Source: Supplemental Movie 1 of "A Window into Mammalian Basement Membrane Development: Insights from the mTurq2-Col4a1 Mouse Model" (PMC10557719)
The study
The authors tag endogenous collagen IV α1, a main basement membrane component, with mTurquoise2 in mice and film the basement membrane in living embryonic skin.

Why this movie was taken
To follow the basement membrane under the epidermis at developing hair follicles. Flank/back skin explants from E14.5-E15.5 mTurq2-Col4a1/+;mTmG/mTmG embryos are folded over an agarose ridge, so the spinning disk microscope views the skin side-on (sagittal). Cyan is mTurq2-COL4A1; red is mTomato, marking all cell membranes. Three columns are three representative examples; the top row shows both channels, the bottom row mTurq2-COL4A1 only. Epidermis is above the basement membrane, dermis below. Frames are 7 min apart; the clock (h:min) runs 00:00 to 05:43. Scale bar 50 µm.

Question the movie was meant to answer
How do the shape and the collagen IV signal of the basement membrane behave over time at hair follicles and in the neighbouring interfollicular epidermis?

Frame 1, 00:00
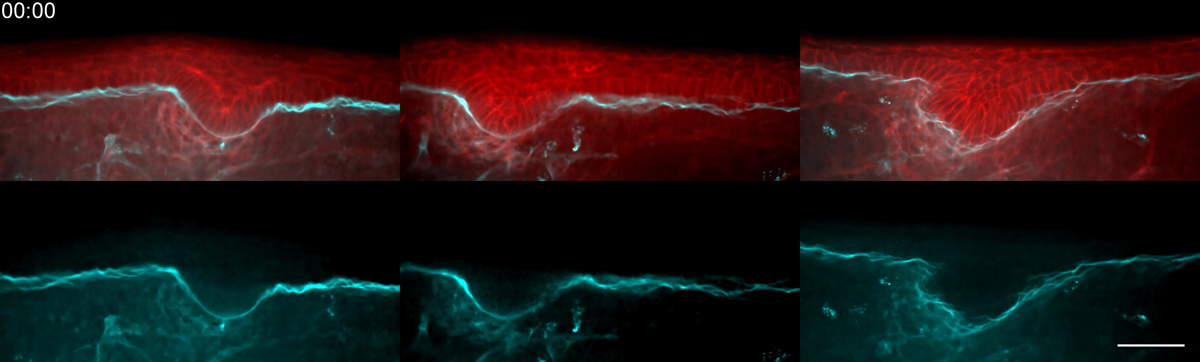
Embryonic skin is building hair follicles here: epidermal cells, prompted by signals exchanged with the dermis, crowd into placodes and push down as buds. The epidermis rests on a basement membrane, a thin sheet of laminin and collagen IV networks. Collagen IV, made largely by dermal cells in many tissues, gives the sheet its tensile strength, so a growing bud must bend it and either stretch it or enlarge it with new material. Because mTurq2 is fused to endogenous COL4A1, its signal reports where collagen IV has accumulated, though not directly how fast it turns over.

All three follicles have already invaginated, and the basement membrane follows each bud without an obvious break. In the first two, collagen IV looks thinner and dimmer around the bud tip than along the shoulders and interfollicular epidermis, which could reflect stretching, remodelling or slower deposition. The third follicle's elongated keratinocytes fan toward their base, and its membrane appears as several strands, probably a folded or curved sheet caught obliquely. A rounded cell on its flank, touching the membrane, is probably in mitosis. Collagen IV patches in the dermis may mark vessels or matrix-producing cells. The coming hours will test whether bud shape and collagen IV change together, compared with the flat neighbouring epidermis.

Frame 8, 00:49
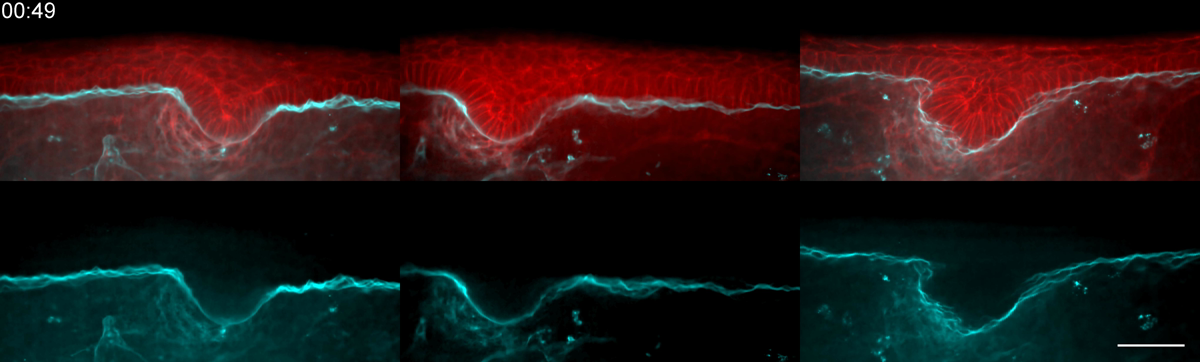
The buds are already growing, gradually enough to miss from one frame to the next. The first deepens by about 4-6 µm below its shoulders and the second by about 3 µm, while the third holds its depth and reshapes at its neck. There, the frayed collagen IV edge resolves into a sharp hook, so the basement membrane tucks back between bud and interfollicular epidermis. The bud's fanned keratinocytes probably push sideways as dermal cells pack against this flank, folding an intact sheet; a small shift in the imaged plane could add to the effect.

Keratinocytes are also dividing. The rounded cell on the third bud's shoulder gives way by 00:07 to two smaller profiles, one beside the basement membrane, so it probably divided. Inside that bud, another cell rounds up around 00:28–00:35 and is no longer evident by 00:49, with no daughters resolved.

In the dermis, clusters of mTurq2-COL4A1 puncta shift within minutes, and one beside the neck compacts. This suggests vesicles in mobile cells, secretory or degradative, rather than fixed matrix. The first two bud tips remain dimmer than their shoulders, and the interfollicular membrane stays continuous.

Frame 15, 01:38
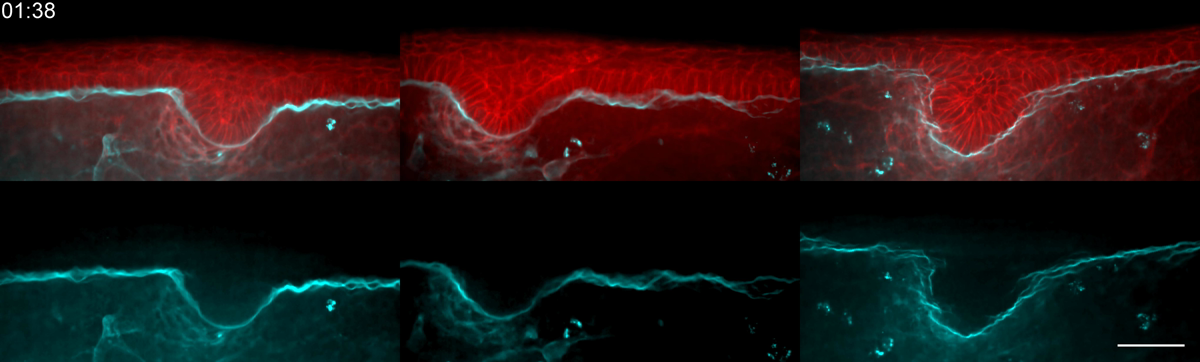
The third bud is now growing while it remodels its outline. It deepens by about 5 µm, its base becomes steeper-sided, and the hook at its neck opens into a steep wall, with the basement membrane continuous throughout. This fits a pliable sheet yielding to keratinocyte packing and dermal resistance. However, some bud cells that were long and fanned now show as rounded profiles, so the optical section has probably shifted too, which leaves the hook's opening uncertain.

The first bud deepens by another 3 µm or so and the second by about 1 µm, both with thin tips. Collagen IV softens along one flank of the second bud, and the neighbouring interfollicular membrane separates into strands farther out. Movement of a wavy sheet through focus explains this better than degradation.

Beneath the second follicle, scattered COL4A1 puncta gather into compact, brighter bodies, while another cluster blurs into a haze. A branching COL4A1 outline that becomes clearer beside them is probably a small blood vessel, whose own basement membrane also contains collagen IV. The puncta beside it fit mobile, cell-associated cargo, but secretion and uptake remain indistinguishable.

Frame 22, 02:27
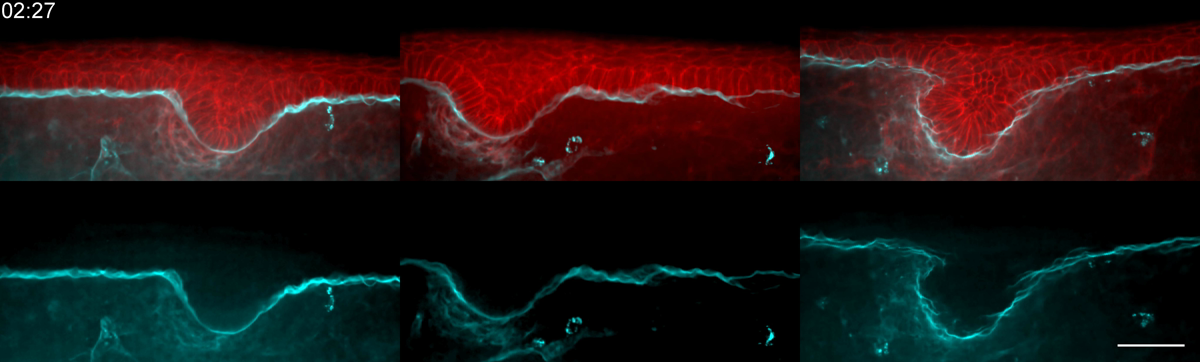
All three buds are deepening over a continuous basement membrane, too slowly for any single frame to show it. Below their shoulders, the first and third gain roughly 5 µm and the second about 2 µm. The third bud's base fills out into a broad, rounded bowl, and its neck hook returns from about 01:52, which fits a standing fold that crosses the focal plane. The first two buds keep their thin tips.

Individual dermal cells change far faster. Beneath the interfollicular epidermis beside the first follicle, a compact COL4A1 cluster opens into a ring by 02:13, then stretches into a string reaching toward the basement membrane. The puncta probably sit in one cell's cytoplasm around an unlabelled nucleus or vacuole. Such rapid shape change suggests a migratory cell, perhaps a macrophage carrying internalised collagen IV, though a secretory fibroblast is not excluded. The nearby membrane shows no matching gain or loss.

Beside the second bud, a collagen IV meshwork persists among crowded dermal cells, probably the dermal condensate.

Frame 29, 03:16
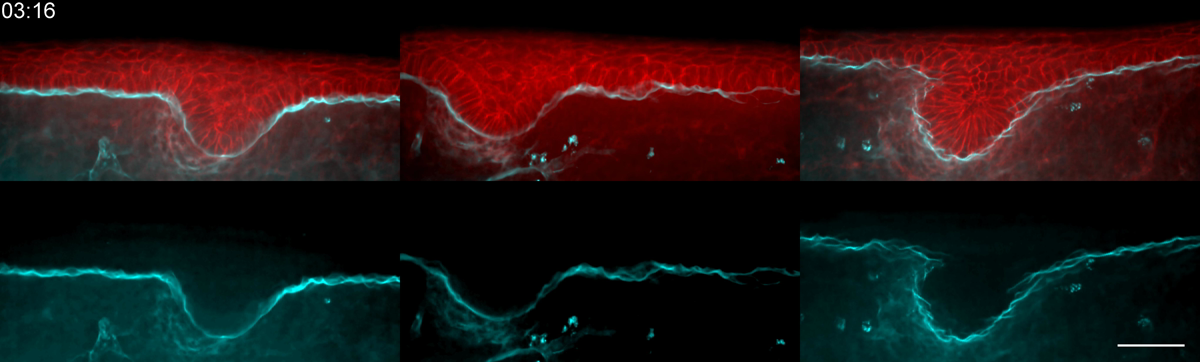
The third bud's basement membrane wrinkles while its overall course holds. The neck hook persists throughout, supporting a standing fold. Below it, from about 02:48, the collagen IV line along the same flank breaks into short oblique strands that angle up between the bases of the keratinocytes, and these remain at 03:16. The sheet is probably corrugating as tightly packed basal cells press on it, though pleats drifting into focus could look similar. The keratinocytes converge in a clearer radial fan while this bud gains only about 2 µm in depth. The first bud gains another 3–4 µm and is also widening; the second gains a little.

Above the second bud's basal layer, a keratinocyte rounds up from 02:34 to 02:55 and is replaced by a smaller profile at 03:02, so cells away from the basement membrane probably divide too.

Dermal COL4A1-bearing cells keep moving. Beside the first follicle, the string contracts to a compact body by 02:34, then to a faint dot, so its approach left no visible mark on the membrane. Beneath the second follicle's interfollicular epidermis, a crescent opens into a ring by 02:48 before shrinking, again fitting puncta around an unlabelled nucleus or vacuole.

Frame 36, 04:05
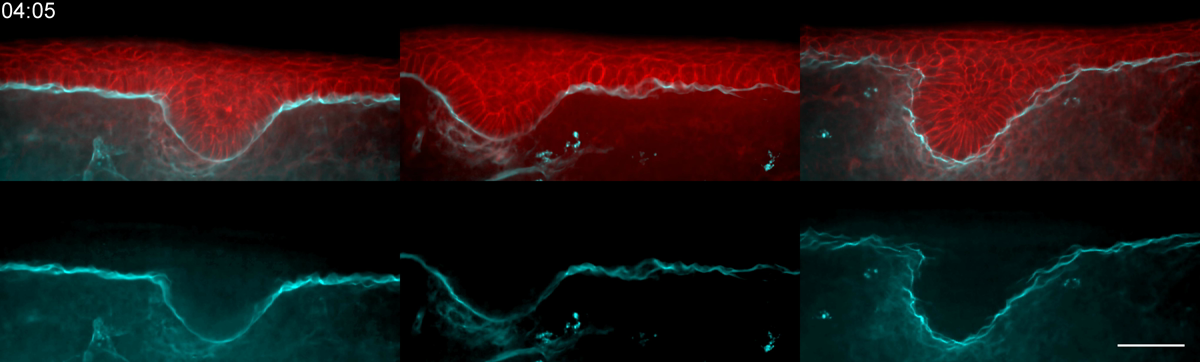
The first bud is growing deeper and broader as its neck steepens. It gains roughly 3–5 µm in depth, one side of the neck turns from a slope into a sharp corner, and the collagen IV strands beside it merge towards one line. From about 03:51 its keratinocytes appear as a rosette around a bright membrane-rich centre, probably where elongated cells' apical ends meet. The dermal mesh fades at the same time, so drift of the optical section may exaggerate the change.

The other two buds gain about 2–5 µm. In the third, the oblique strands settle into more continuous, still wrinkled lines, so the corrugations are reversible or pass through focus rather than tears.

Several keratinocytes round up. One at the first bud's tip does so around 03:09–03:23. One within the second bud gives way to smaller profiles by 03:30, possibly a division. A tall basal cell in the interfollicular epidermis beside the second bud rounds from 03:58 to 04:05, directly above the basement membrane, which keeps its course.

Dermal COL4A1-bearing cells keep reshaping: beneath the second follicle's interfollicular epidermis, one far body stretches into a string while another disperses.

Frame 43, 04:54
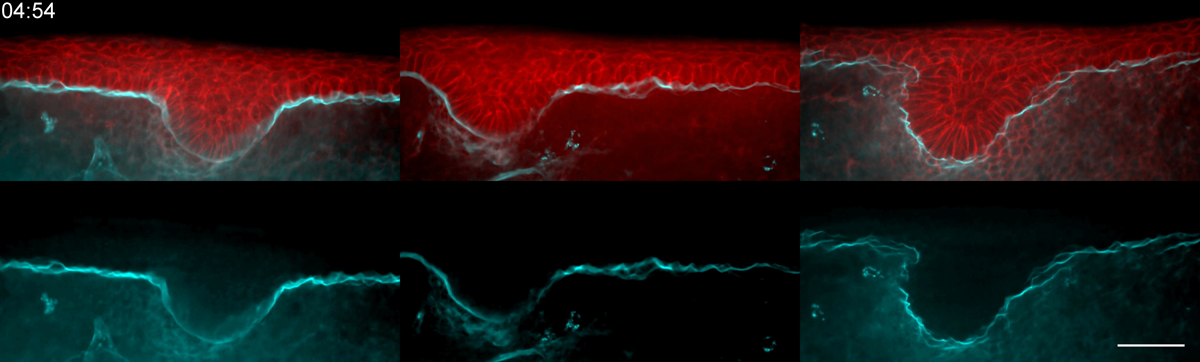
A basal keratinocyte in the interfollicular epidermis beside the second bud divides. The cell that had rounded against the basement membrane gives way at 04:19 to a small round daughter displaced toward the surface, with the other probably left at the base. This fits a perpendicular division that adds a cell to the layer above, and the membrane beneath stays continuous.

Growth slows. The third bud gains at most about 2–3 µm. Its tip flattens into a floor without the base widening, its keratinocytes keep their radial fan, and the neck hook sharpens again. The opposite flank's collagen IV becomes stepped and separates into kinked strands. Basal cells may press local pleats into a compliant sheet, but closely packed dermal cells also become clear beside this flank from about 04:12, so a changed optical section may contribute. The first bud's rosette fades while its steep neck corner persists, so it was probably a passing view of converging cell ends.

Dermal COL4A1-bearing cells remain the fastest element. Beside the third bud, puncta shift from an arc to a ring, scatter, and fade with little net travel. Another cluster emerges beside the first bud after about 04:19, while those beneath the second disperse and dim.

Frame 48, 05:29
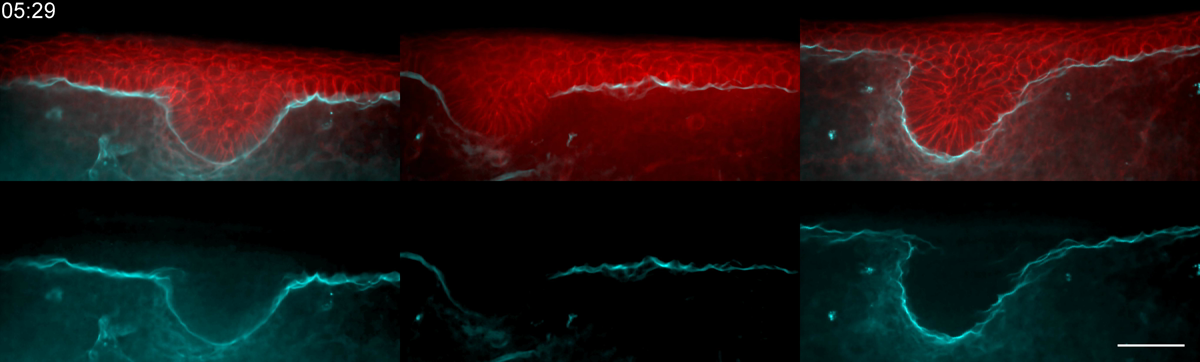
The basement membrane keeps its course while the optical section crosses different parts of it. Around the second bud, collagen IV drops sharply between 05:22 and 05:29, but mTomato dims over the same bud and the neighbouring interfollicular sheet stays bright. Loss of focus or light there explains this better than degradation, which should spare keratinocyte membranes.

Between 05:08 and 05:15 the first and third buds change abruptly in one step: the third's flat, stepped floor becomes round and smooth, the packed dermal cells beside it vanish, and faint collagen IV spurs appear inside both necks. The section probably jumped, and the spurs are probably the curved rim seen obliquely. The first bud measures about 2–3 µm deeper, but the jump makes that uncertain. The second holds its depth until its tip is lost from view.

Beside the first bud, interfollicular collagen IV splits into shallow loops beneath basal cells, suggesting that the sheet is scalloped around individual cell bases.

Beneath the second follicle's interfollicular epidermis, dermal COL4A1 puncta form a ring by 05:15, then compact by 05:22, again fitting cell-associated cargo.

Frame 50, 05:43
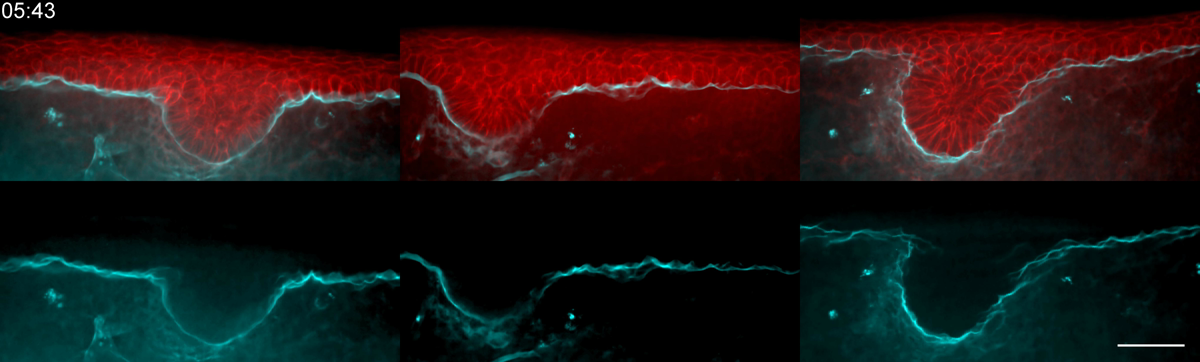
The second bud's basement membrane was intact all along: collagen IV reappears around its base by 05:36, seven minutes after it seemed lost, and the mTomato-marked keratinocytes sharpen with it. Degradation followed by rebuilding would not restore both signals so quickly along the same contour, so the earlier dimming was optical. The recovered sheet is still thin at the tip and wispy on one flank, beneath a clear radial fan of keratinocytes. Above the fan, a large rounded cell stands out at 05:43, possibly entering mitosis.

Dermal cells keep rearranging their COL4A1 cargo. Beside this bud, a forked cluster opens into scattered puncta, then compacts into a bright body by 05:43. Near the first bud, a hazy body resolves into separate puncta.

The first and third buds hold their outlines in these last minutes, including the third's neck hook. Over nearly six hours, however, all three buds have grown: from about 28 to 50 µm below the shoulders in the first, 32 to 44 µm in the second and 58 to 79 µm in the third. The sheet has kept pace without a visible break, so it must have stretched, gained material or both. Signal strength alone cannot separate these.

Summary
Epidermal keratinocytes are building hair follicles by pushing into the dermis as buds, over a continuous collagen IV-containing basement membrane that must stretch or enlarge with them. All three buds deepen. Measured from their shoulders, the first goes from about 28 to 50 µm, the second from about 32 to 44 µm and the third from about 58 to 79 µm. The first also broadens, from roughly 49 to 73 µm at half depth. The growth is gradual; in the first bud most of it has happened by 03:16. Its tip sinks about 19 µm while a nearby collagen IV-outlined structure in the dermis moves only about 3 µm, so it is not just tissue drift. A section sliding toward the bud's centre could still inflate the values.

The third bud's neck hook comes and goes from 00:49, while its flank wrinkles around 03:16. The first bud's neck forms a sharp corner by 04:05. No lasting break appears; the second bud's dimming at 05:29 recovered by 05:36 and was optical. Dermal COL4A1-bearing bodies, probably in cells, reshape within minutes. Keratinocytes divide in and beside the buds: probably at the third bud's shoulder by 00:07, and most clearly in the interfollicular epidermis at 04:19, where a small daughter appears above the basal layer.

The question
The movie answers this partly. Shape is the clearer part: from 00:00 through 03:16 to 05:43, the follicular sheet stays continuous while it deepens in all three buds, and the interfollicular sheet stays comparatively flat with local ripples and loops. In the imaged section, the contour through each bud and its shoulders lengthens by roughly 15 to 35 µm. Collagen IV signal is less certain. The first bud's tip carries about a third of the interfollicular signal throughout, and the second tip stays thin. The third tip brightens by about half before the section jump at 05:15, so tip thinning is not universal. Interfollicular signal falls by about a third beside the second bud, but only about a tenth beside the others. Focus drift, overlapping strands and possible bleaching prevent firm comparisons. In similar skin explants with tagged COL4A2, photobleaching marks showed the follicle tip's membrane lengthening by about 30% in 7 h, with half its collagen IV signal recovering in about 3.4 h [PMC11629887]. Enlargement by rapid collagen IV incorporation is therefore a likely explanation here, though this movie does not measure it.

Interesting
The dermal collagen IV mesh lies mainly along one flank in all three buds, the same flank that carries the steep neck in the first and third. Condensate cells and matrix might bias tilted, planar-polarised growth. I am moderately sure of the asymmetry, unsure of the cause, because densely packed dermal cells also appear on the third bud's other flank (04:12–05:08). Whole-mount imaging with SOX2 and known body axes, including Vangl2 mutants, would test it.

Compact dermal COL4A1 clusters open into rings, strings and scattered puncta throughout. They probably reflect vesicles in mobile cells, making or clearing collagen IV, and they differ from the steadier branching outlines in the dermis, which are probably vessels. I am fairly sure of the movement, not its direction. Macrophage and fibroblast reporters, lysosomal markers and photoconvertible COL4A1 could distinguish these.

Interfollicular and follicular sheets ripple at about the scale of basal cells, suggesting that individual cells indent a compliant sheet. Confidence is low to moderate because a wavy sheet crossing focus looks similar. Fast volumetric imaging with myosin inhibition or laser cuts would test it.

